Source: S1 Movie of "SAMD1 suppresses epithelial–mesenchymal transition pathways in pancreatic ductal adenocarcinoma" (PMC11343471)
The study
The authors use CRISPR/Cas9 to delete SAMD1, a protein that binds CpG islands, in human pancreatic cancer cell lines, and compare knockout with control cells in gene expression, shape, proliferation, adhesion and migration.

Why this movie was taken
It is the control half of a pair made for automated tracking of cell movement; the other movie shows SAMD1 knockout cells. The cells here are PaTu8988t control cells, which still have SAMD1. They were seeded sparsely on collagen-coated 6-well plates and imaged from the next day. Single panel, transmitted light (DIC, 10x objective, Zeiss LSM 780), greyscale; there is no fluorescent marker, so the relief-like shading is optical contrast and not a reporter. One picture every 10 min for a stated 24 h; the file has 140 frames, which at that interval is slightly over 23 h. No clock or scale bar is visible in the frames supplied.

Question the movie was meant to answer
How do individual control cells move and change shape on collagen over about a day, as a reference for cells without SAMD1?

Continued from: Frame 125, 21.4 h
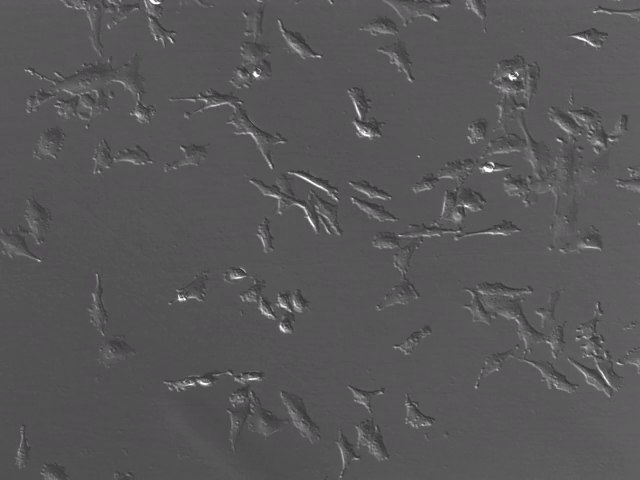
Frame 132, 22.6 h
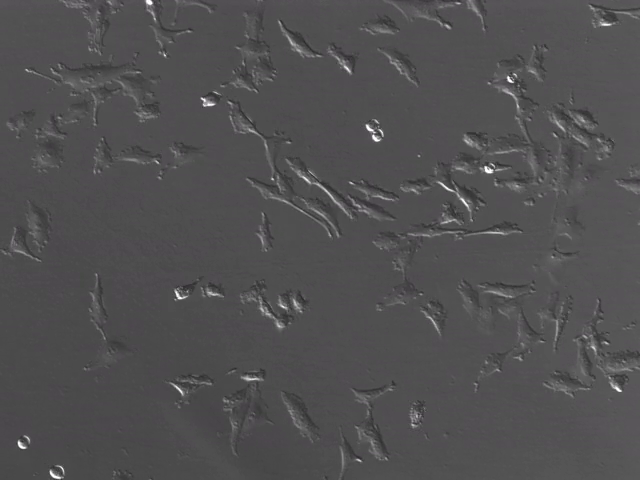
Mitosis again ends a contact between migrating cells. In the touching pair above the central cluster, the lower cell rounded by 21.8 h while a thin link still joined it to its partner. By 22.1 h the link was gone and the freed partner was crawling away, so adhesion loss during rounding, rather than repulsion, probably parted them. The sphere lengthened at 22.4 h and was two bodies by 22.6 h, consistent with anaphase elongation and then cleavage, all within about an hour. At lower left, a spindle and then a flat neighbour became smooth spheres, probably mitotic but undivided.

Other cells contracted without dividing. An upper-right spindle and an isolated cell right of centre compacted, then re-extended, the latter on a new axis after moving. A compact cell left of the lower central cluster crossed to another neighbour. Left of centre, a long-armed cell collapsed between 22.3 and 22.4 h, probably by myosin-driven recoil; its fate is open.

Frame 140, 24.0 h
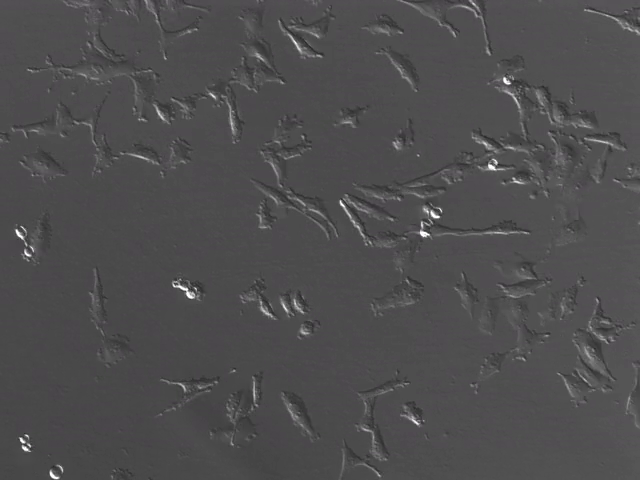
The control cells end the movie still cycling between grip, division and renewed migration. The pair born at 22.6 h shows the fastest recovery: thin margins surrounded both daughters by 22.8 h, and by 23.1 h they were flat and well separated, probably through rapid integrin re-engagement and lamellipodial spreading.

Two neighbours right of centre contracted together and were smooth spheres by 23.1 h. One cleaved by 23.8 h and the other appears to be two bodies at 24.0 h. A left-edge cell followed a similar course, while only one of the lower-left spheres has divided. The long-armed cell that collapsed at 22.4 h was a sphere by 23.0 h and two bodies by 23.1 h, so its recoil was mitotic entry; its daughters respread, helping link the upper clusters. Left of the lower central cluster, a cell that has carried a refractile body since the start also rounded by 23.0 h and is lobed at 24.0 h.

The long central spindle stayed stretched until 23.8 h, then lost its upper attachment and recoiled toward its lower end by 24.0 h, as expected when myosin tension outlasts a weakening adhesion. Below it, a tapered cell joined its branched neighbour and stayed, so contacts here can persist as well as repel.

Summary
These cells crawl on collagen by balancing grip against contraction, and they leave that cycle to divide. At 0 h most are single spindles or broad, knobbly cells. Protrusions, probably actin-driven and integrin-anchored, extend and withdraw. Tails release suddenly, as expected when myosin tension beats weakening adhesions. Early on, cells mainly reshape with little travel. From about 4 h they meet, slide along and leave one another more often.

Division recurs throughout, with many cells rounding and cleaving at 9.5-15.9 h. Mother cells let go of collagen, become smooth spheres and split, commonly in about 0.5-1.5 h though one stayed round for over 3 h. Daughters often regrip within about an hour, but sisters commonly spread out of step, and one pair stayed compact from 11.1 h until about 19.9 h. Other cells collapse without dividing and re-extend, as at 6.4-7.4 h, 16.2-17.1 h and 20.2-21.4 h. Two small refractile bodies never visibly spread and ride on other cells from the first frame; they are probably dead or detached cells.

By 24.0 h the field is more crowded, through division and probably some entry from outside; the area covered by cells is roughly 1.6 times that at the start. Loose, branched networks have formed at upper left and right, but no compact epithelial islands. Isolated cells and new divisions persist.

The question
The movie answers this partly. It clearly shows shape change: control cells switch between spindle, broad, compact and rounded forms, and these states are reversible (0.0, 7.9, 15.9 and 18.8 h). It also shows the style of movement: intermittent, often reorienting, with brief directed runs such as the flat cell advancing behind a broad margin at 20.2 h, which had compacted by 20.5 h. Contacts variously part or persist.

It does not give speed or persistence, because I followed selected cells by eye, without a scale bar or tracks. Division, contact, carried bodies and stage drift in the first 1.5 h would also distort tracking. The effect of SAMD1 cannot be judged without the knockout movie.

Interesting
1. Sister cells often respread out of step: right of centre, one flattened by 8.5 h and the other only by 9.3 h; in the crowded upper-right group, one by 2.1 h and the other by 5.7 h. They could inherit adhesions or retraction fibres unequally, or neighbours could interfere; in other cells, daughters respread along retraction fibres left by the mother (PMC7614879). I am confident of the delay but not its cause. Paxillin and active-integrin imaging of isolated sisters on patterned collagen would test this.

2. Abrupt collapse followed by re-extension, sometimes on a new axis (20.2-21.4 h), may be a RhoA-driven reset of polarity. Alternatively, chance loss of some adhesions could come first: in HeLa cells, partial de-adhesion is enough to trigger ROCK-dependent rounding without mitosis (PMC10165398). I am fairly sure the best-followed cells were not dividing, but unsure of the mechanism. A RhoA sensor with paxillin and histone markers, plus mild ROCK inhibition, would test the order.

3. Rounding-to-cleavage time varies from about half an hour to about 3 h. Spindle-checkpoint delay could explain this. The variation looks real, but 10-min sampling and unseen chromosomes limit certainty. The two slowest mothers, both at lower left, also had daughters that blebbed and spread late. Histone and tubulin imaging, with and without MPS1 inhibition, would separate delayed anaphase from slow cytokinesis or early rounding.

